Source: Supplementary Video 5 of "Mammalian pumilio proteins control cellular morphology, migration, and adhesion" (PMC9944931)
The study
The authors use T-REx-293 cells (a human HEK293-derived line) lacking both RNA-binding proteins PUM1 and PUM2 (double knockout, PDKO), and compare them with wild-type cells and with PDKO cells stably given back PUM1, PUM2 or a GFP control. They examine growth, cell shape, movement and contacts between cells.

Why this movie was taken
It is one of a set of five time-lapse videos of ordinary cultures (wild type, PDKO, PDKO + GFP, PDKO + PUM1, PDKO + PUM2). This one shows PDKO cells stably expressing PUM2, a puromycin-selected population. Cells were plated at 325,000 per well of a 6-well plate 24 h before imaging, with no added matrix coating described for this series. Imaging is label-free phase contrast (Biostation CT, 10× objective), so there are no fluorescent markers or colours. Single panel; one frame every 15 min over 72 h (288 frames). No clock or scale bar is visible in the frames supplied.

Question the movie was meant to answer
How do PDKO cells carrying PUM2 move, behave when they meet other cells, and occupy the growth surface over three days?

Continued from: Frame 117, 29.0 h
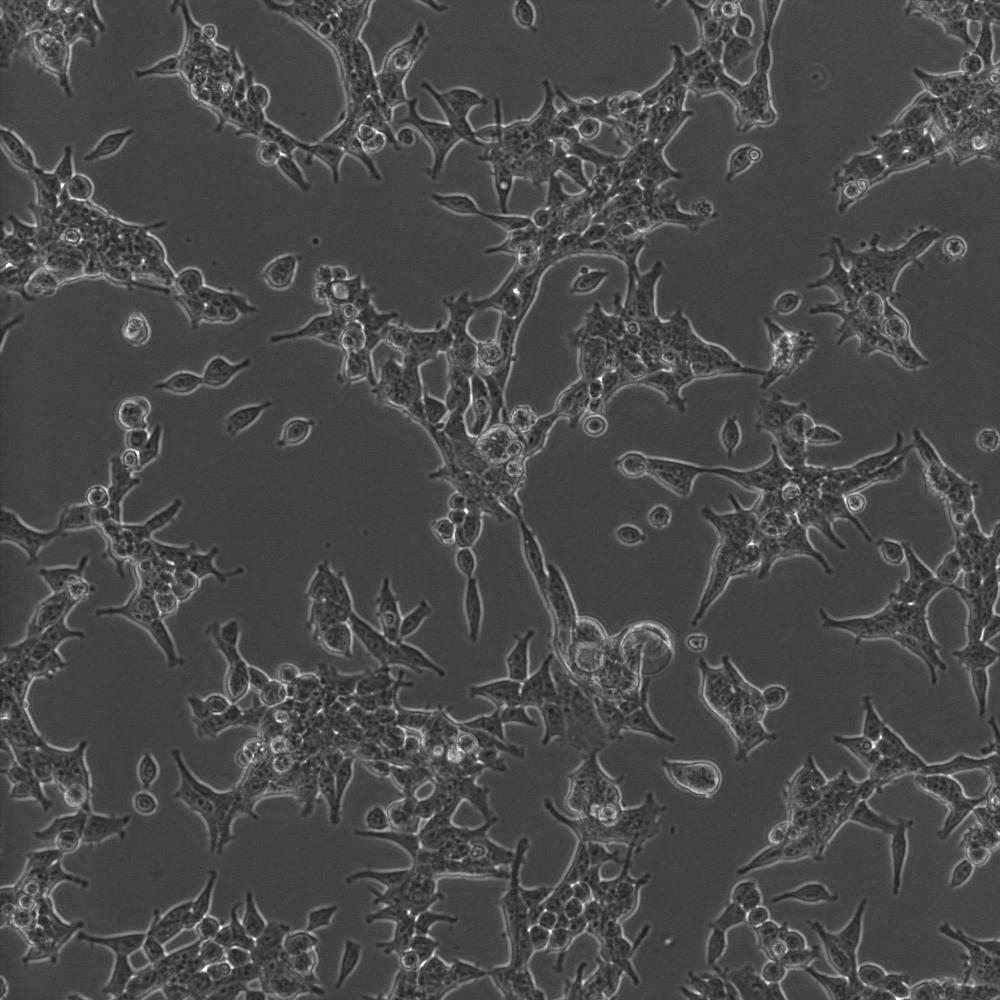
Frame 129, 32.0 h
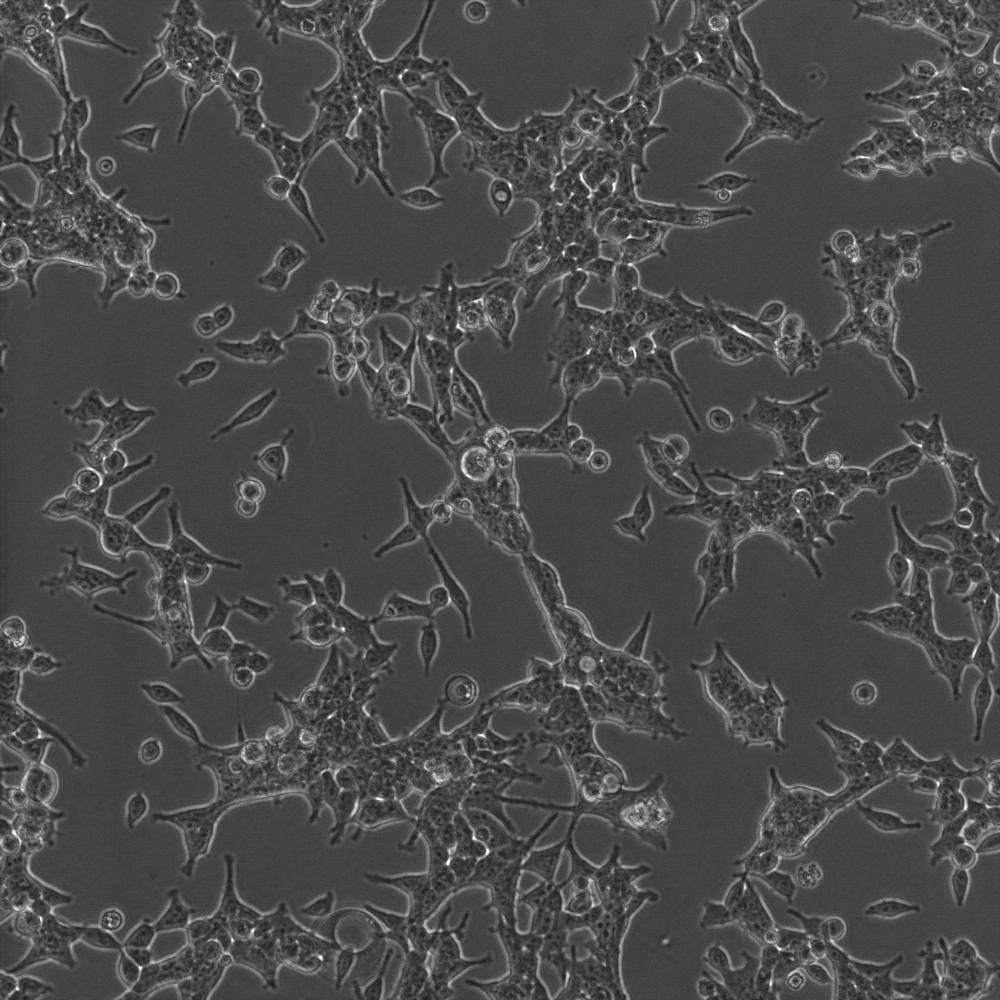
The balloon-bearing PUM2-restored patch recovers from its compaction. It spreads into a flat, spiky sheet from about 30.5 h and joins the patch below it and the hub more broadly, while its strand to the central network survives as a shorter, thicker bridge. Its last large balloon grows paler through 31.5 h and is gone by 32 h, having burst or floated off. Damage was therefore not enough to stop the patch as a whole from adhering, although individual cells may have been lost.

The large cell that failed to divide cleanly fares worse: it keeps its teardrop shape to 30.5 h, rounds again by 30.8 h, is a pair of round lobes at 31 h, and becomes a granular, blebbed mass on the neighbouring patch by 31.2 h, with one pale, smooth lobe still beside it. Death after defective mitosis would fit, but direct apoptosis is also possible.

To its upper right, the two daughters of the division at 25.8 h, which had separated, meet again by 30 h and spread as a V-shaped pair, so sister cells can part and rejoin. Nearby, a stretched neck gives way by about 31.2 h, freeing two cells that then draw together, so traction still trims narrow links.

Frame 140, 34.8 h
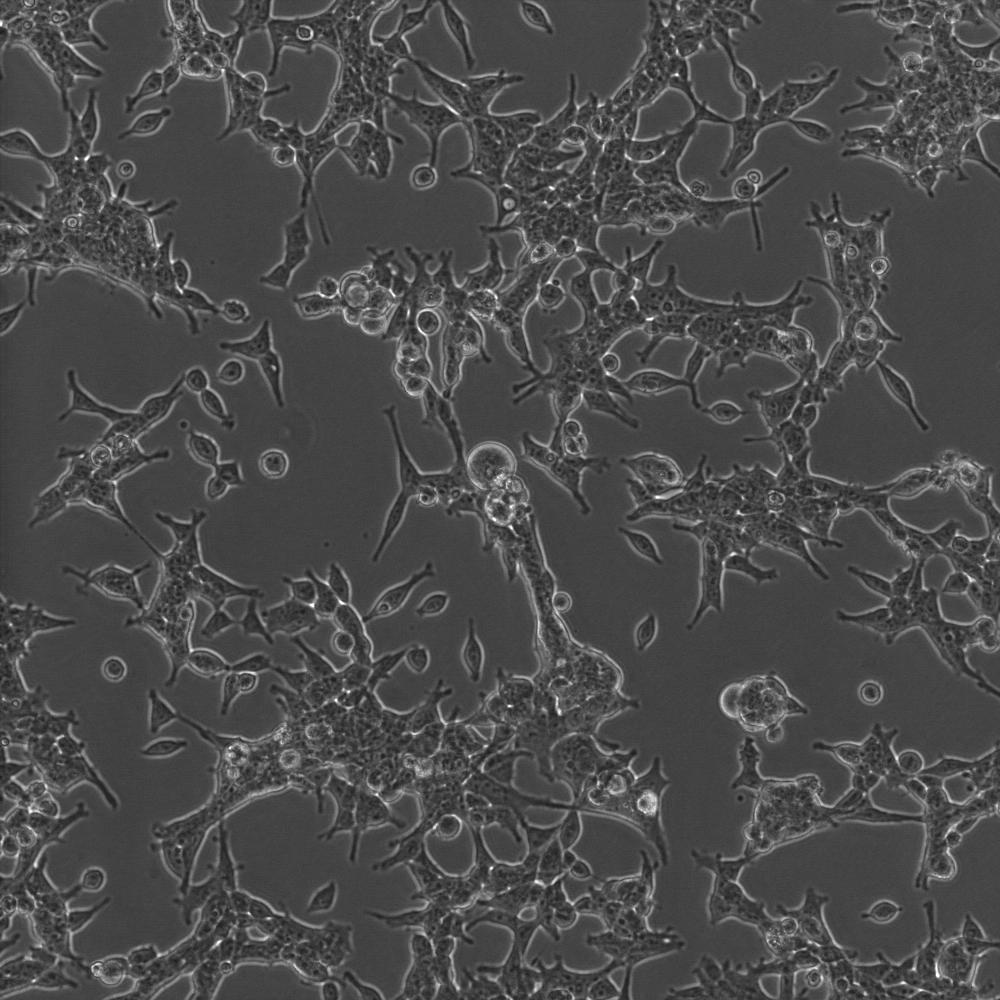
Tension and local cell damage are thinning the hinge of the PUM2-restored mesh, while new links form elsewhere. At the top of the central strand, a large pale balloon inflates beside rounded cells between 33.0 and 33.5 h, quick enough to suggest fluid entering a damaged cell. The node then loses its right-hand arm by 34.8 h, and its support from the network above narrows to one stretched leg. Weakened cell-dish grip there would help traction break junctions, though tension alone could do it.

The isolated flat sheet at right narrows from about 33 h and is a rounded, ballooned ball by 34.8 h, so spreading is reversible; cortical contraction after adhesions release would fit, perhaps with cell damage. The granular mass on the lower hub shrinks to a compact bright body, which strengthens the case for cell death.

Meanwhile, the network's right arm, the upper-right patch and the cluster below become joined through a new chain by about 34.2 h. Coverage remains incomplete.

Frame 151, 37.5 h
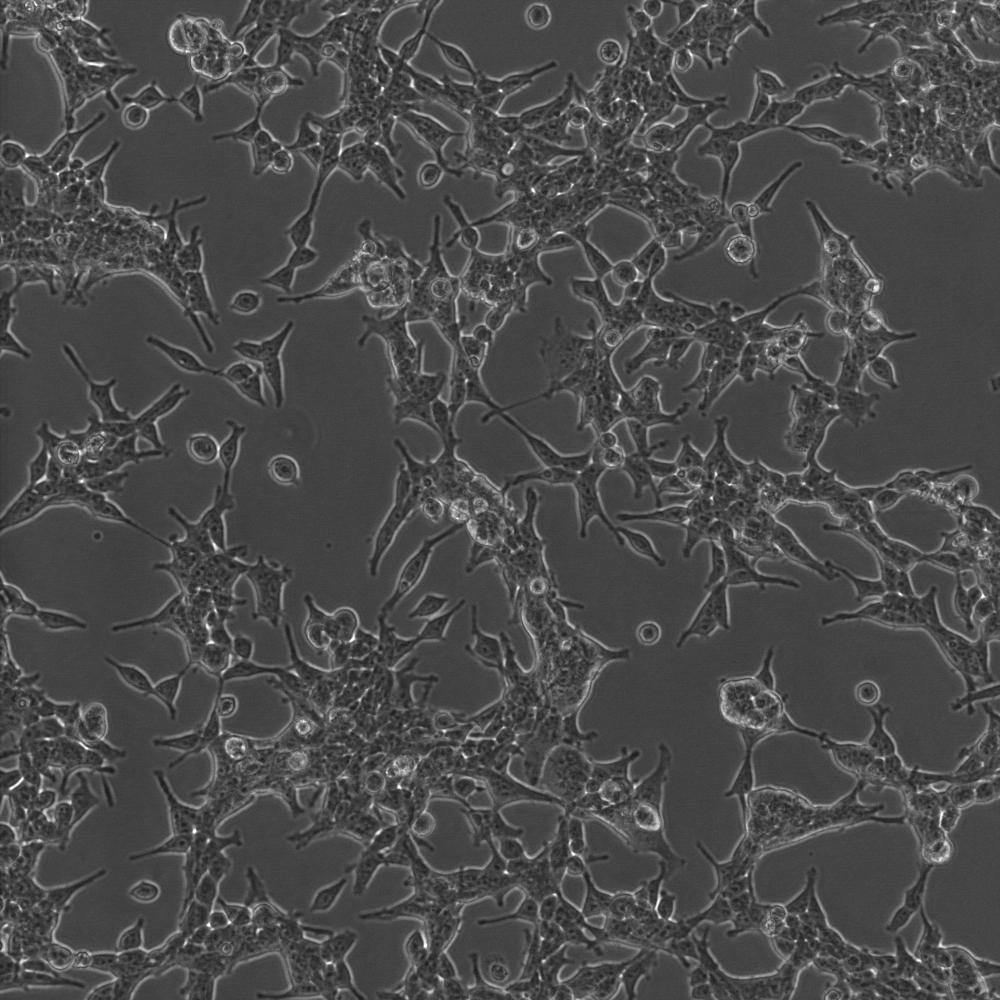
The hinge of the PUM2-restored mesh repairs itself instead of breaking, which corrects the impression of progressive weakening in my last note. The large balloon persists to about 36.0 h, gives way to smaller ones by 36.5 h, and is largely gone by 37 h; the node then flattens. The beaded, rounded cells in the supports above it also spread, restoring two broad legs. Regained cell-dish adhesion probably shares the load that narrow cell-cell junctions carried.

Across the gap, the central sheet spreads a thin, ragged lamella and extends a long process that meets an arm of the hinge by about 37–37.5 h, probably driven by actin polymerization. The small cluster below also spreads and joins the right-hand patch.

The isolated ballooned ball regains anchorage, bridging two neighbours by 37.5 h, so at least some of its cells are viable. Rounding instead moves elsewhere: a top-left cluster compacts and balloons from about 37 h. At lower right, a small spindle cell rounds by 35.0 h and is a doublet one frame later, consistent with a quick division. The doublet compacts, then spreads as two cells in a row against a neighbouring bridge by 37.5 h, adding cells to it.

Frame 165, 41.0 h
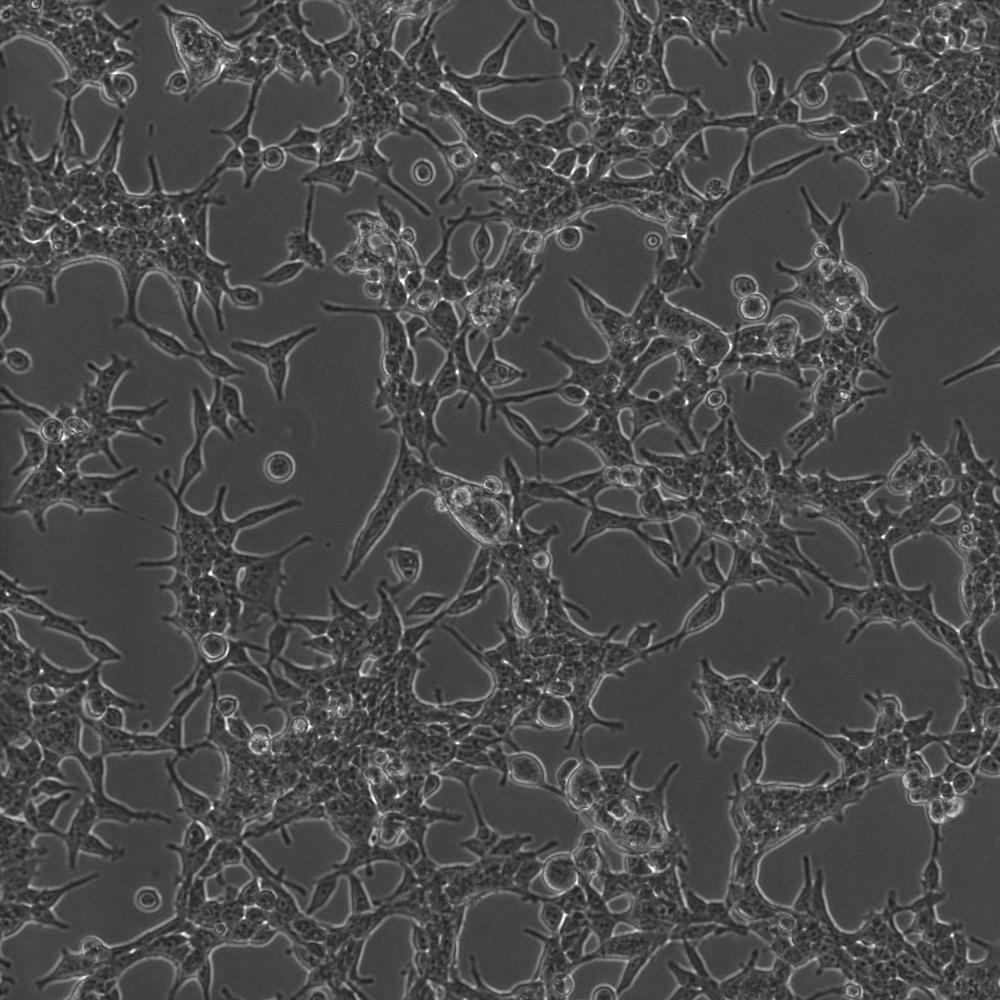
The PUM2-restored groups are flattening again where they had rounded, while the mesh trades one load path for another. The isolated ball spreads steadily into a spiky sheet by 41 h yet keeps its two bridges, and the top-left cluster becomes a flat triangle. Their ballooning was therefore reversible at group level, whatever happened to individual cells; re-formed integrin adhesions would explain it.

One leg suspending the central sheet from the upper network lets go between 38.0 and 38.8 h, opening the bare gap it enclosed. The neighbouring leg holds as a narrow strand, and the sheet's ragged lamella draws in. The sheet's new process to the hinge arm nearly fails too: it thins to a thread at 38.0–38.2 h and its ends stand apart around 38.5–39.0 h, yet they meet again by about 39.2 h and the link then thickens. Released tension fits the breaks, while the two protrusions, still pointing at each other, could remake a junction quickly. Elsewhere, a spindle-like chain links the hub to the right-hand patch by about 40.5 h.

The hinge's repair was only partial: swollen bodies return there, and cells in its supports bead up again. The patch at lower center also thickens and balloons. Coverage is denser, but wide gaps remain.

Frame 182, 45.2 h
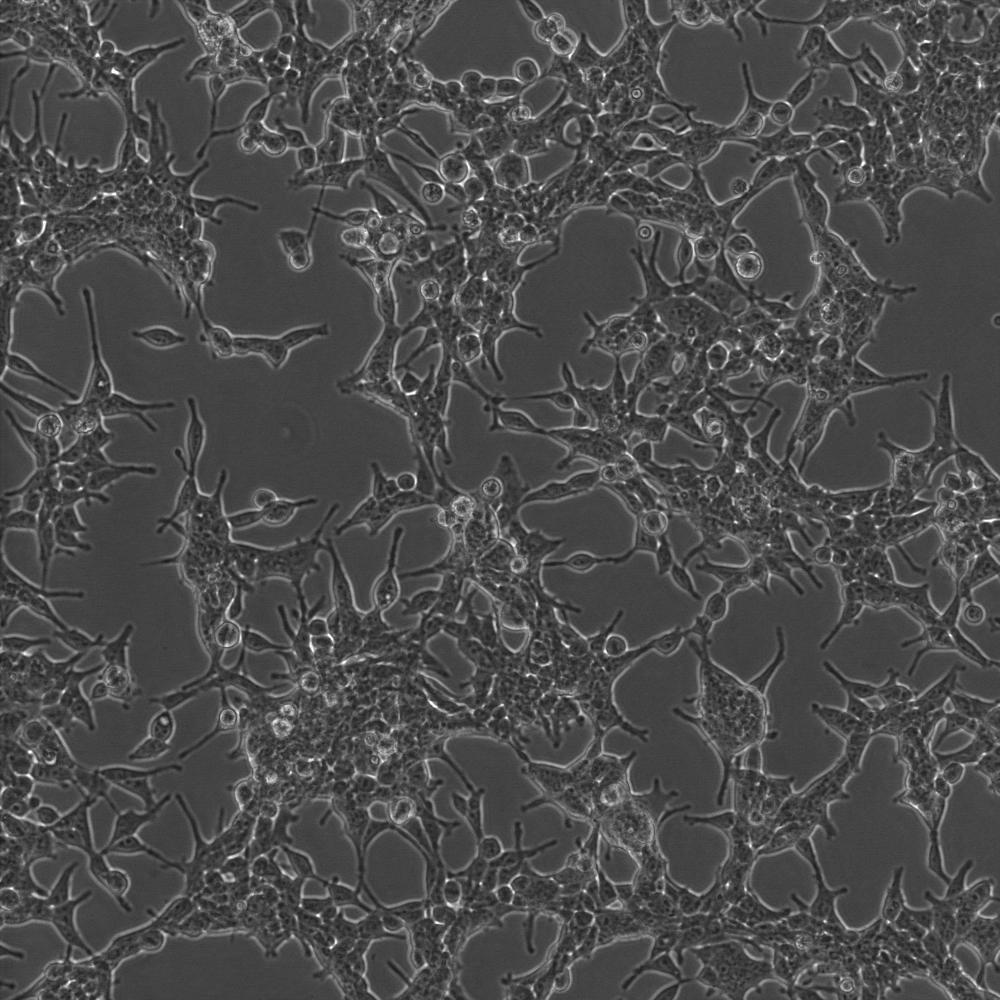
The PUM2-restored mesh swaps load-bearing links again, while its swollen nodes recover only in part. The last narrow strand suspending the central sheet from the upper network parts by about 42.5 h and its ends draw back, as a junction failing under actomyosin tension would. Cells of the sheet then push fresh spikes upward, while the ballooned cluster to its right stretches toward the upper network and joins it by about 44.5 h. The same cluster becomes a long, flatter sheet.

Elsewhere swelling lingers. The hinge's rounded cap narrows but keeps large rounded bodies beside its small bright ones, and the lower-center patch flattens at its upper end yet still carries a broad granular dome at 45.2 h. Recovery of dish adhesion is therefore uneven, and some of these cells may be damaged. The hinge's long trailing spindle shortens by 42.5 h and is later a small spread group there.

On the left, the hanging chain breaks between about 44.2 and 44.8 h, and its upper part joins a formerly solitary three-pronged cell. The isolated spiky sheet loses its right-hand bridge and contacts the central network's chain by 45.2 h. Rounded cells are now common along the upper network; some may be mitotic, but lineages cannot be followed there. Large bare areas persist.

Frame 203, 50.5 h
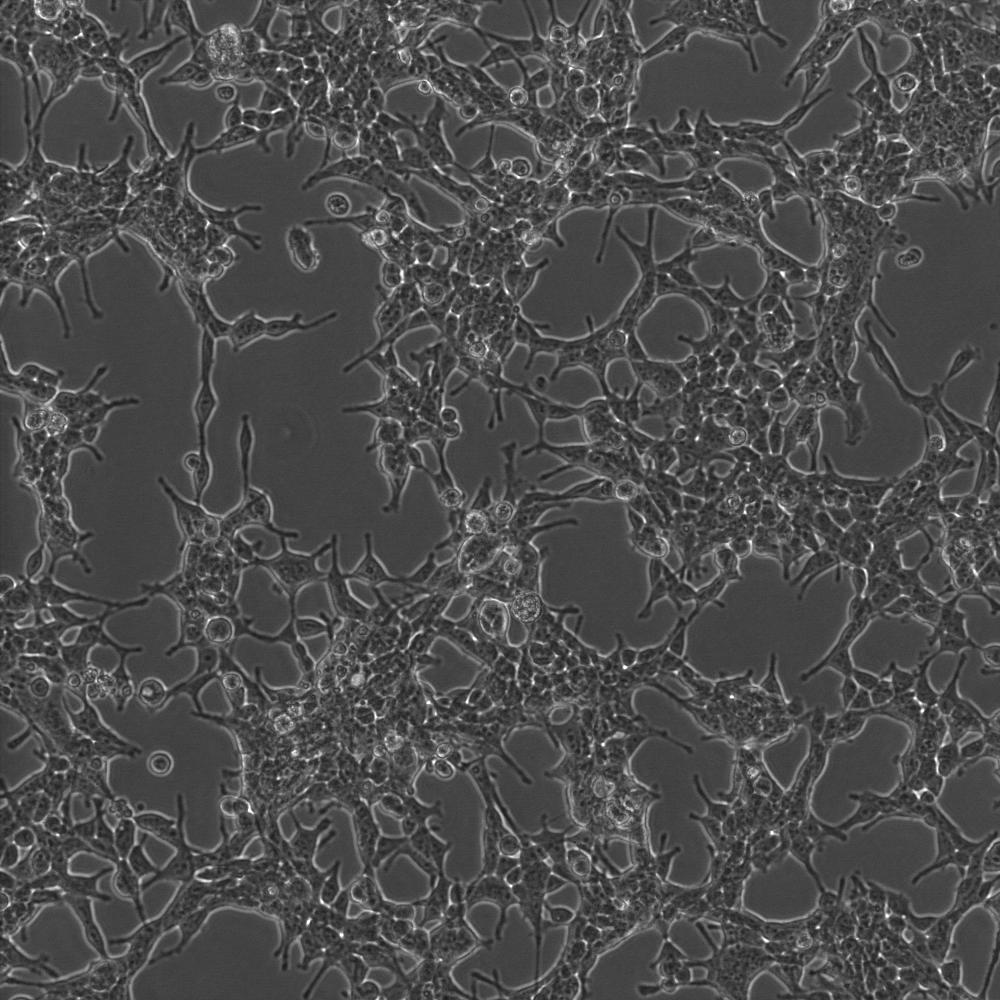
The PUM2-restored mesh is tying its central sheet to the left-hand network, then remodelling it from within. A chain of cells spans the gap between them by about 46–47 h, and a second arm meets the same network by about 47–48 h and widens into a smoothly concave bridge. That shape fits contractile tension shared through cadherin junctions.

Inside the sheet, a small opening appears around 48.8 h and grows into a round hole bordered by cells, while a lower hole shrinks and largely fills by 50.5 h. Cells probably pull apart locally as others spread or crowd in; death is not needed to explain the hole. The supports below the left-hand network meanwhile lose most of their hold on the lower hub, and one ends as a compact, spiky cluster hanging from that network.

Beside the hub, an isolated spindle cell rounds by 47.0 h, shows three or more lobes at 47.8 h, and has become at least two elongated cells in a row by 48.8 h. This is a clear division, although the lobes could be cytokinetic blebs or a multipolar split. On the left, the broken hanging chain reconnects between 47 and 48 h. A solitary spindle cell rounds up by 48 h and appears to end at the left-edge cluster, so its rounding could be mitotic or weakened adhesion. Swollen bodies persist at the hub's upper node. Large bare areas remain.

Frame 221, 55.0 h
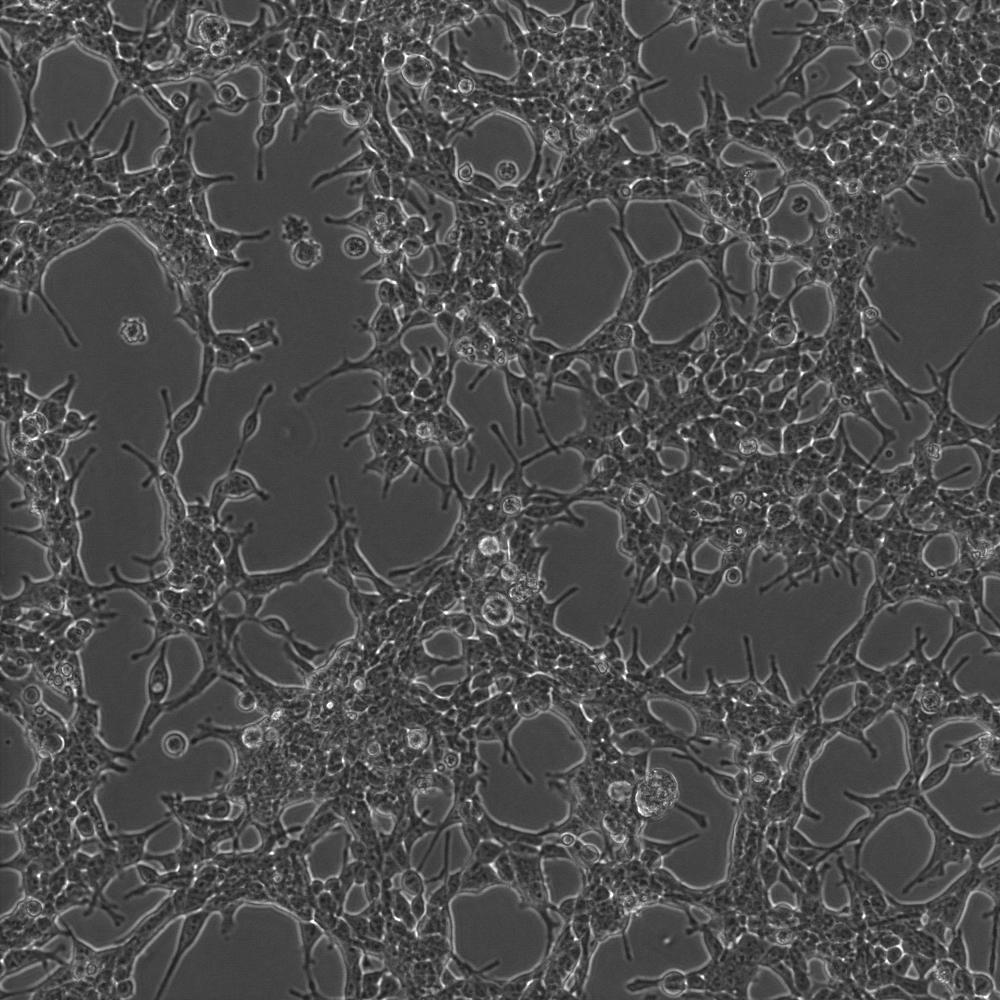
The PUM2-restored cells now divide the openings in the central sheet with taut struts, while the sheet's lower supports fail. The round hole enlarges until about 52 h, then becomes polygonal. Beside it, a broad three-armed group narrows into a Y whose arms reach the upper network, as balanced actomyosin pull across adhesive contacts would produce. From about 52.8 h, spindle-like cells extend across the gap to its right and split it into smaller windows, so cells close this gap by bridging before filling it.

Along the sheet's lower edge, the arms toward the patch below thin to little more than threads by 55 h, and its margin now bristles with short protrusions. Dish adhesion may be taking over the load.

The lower-center patch sheds its swollen cells sideways: granular, blebbed bodies gather at its edge from about 52.8 h and round up into one large granular sphere by 53.8 h, which is still there at 55 h while the patch around it stays spread. The sphere could be dying cells extruded together, so recovery is incomplete. The hanging chain on the left holds, but its side arm retracts late. Large bare areas remain.

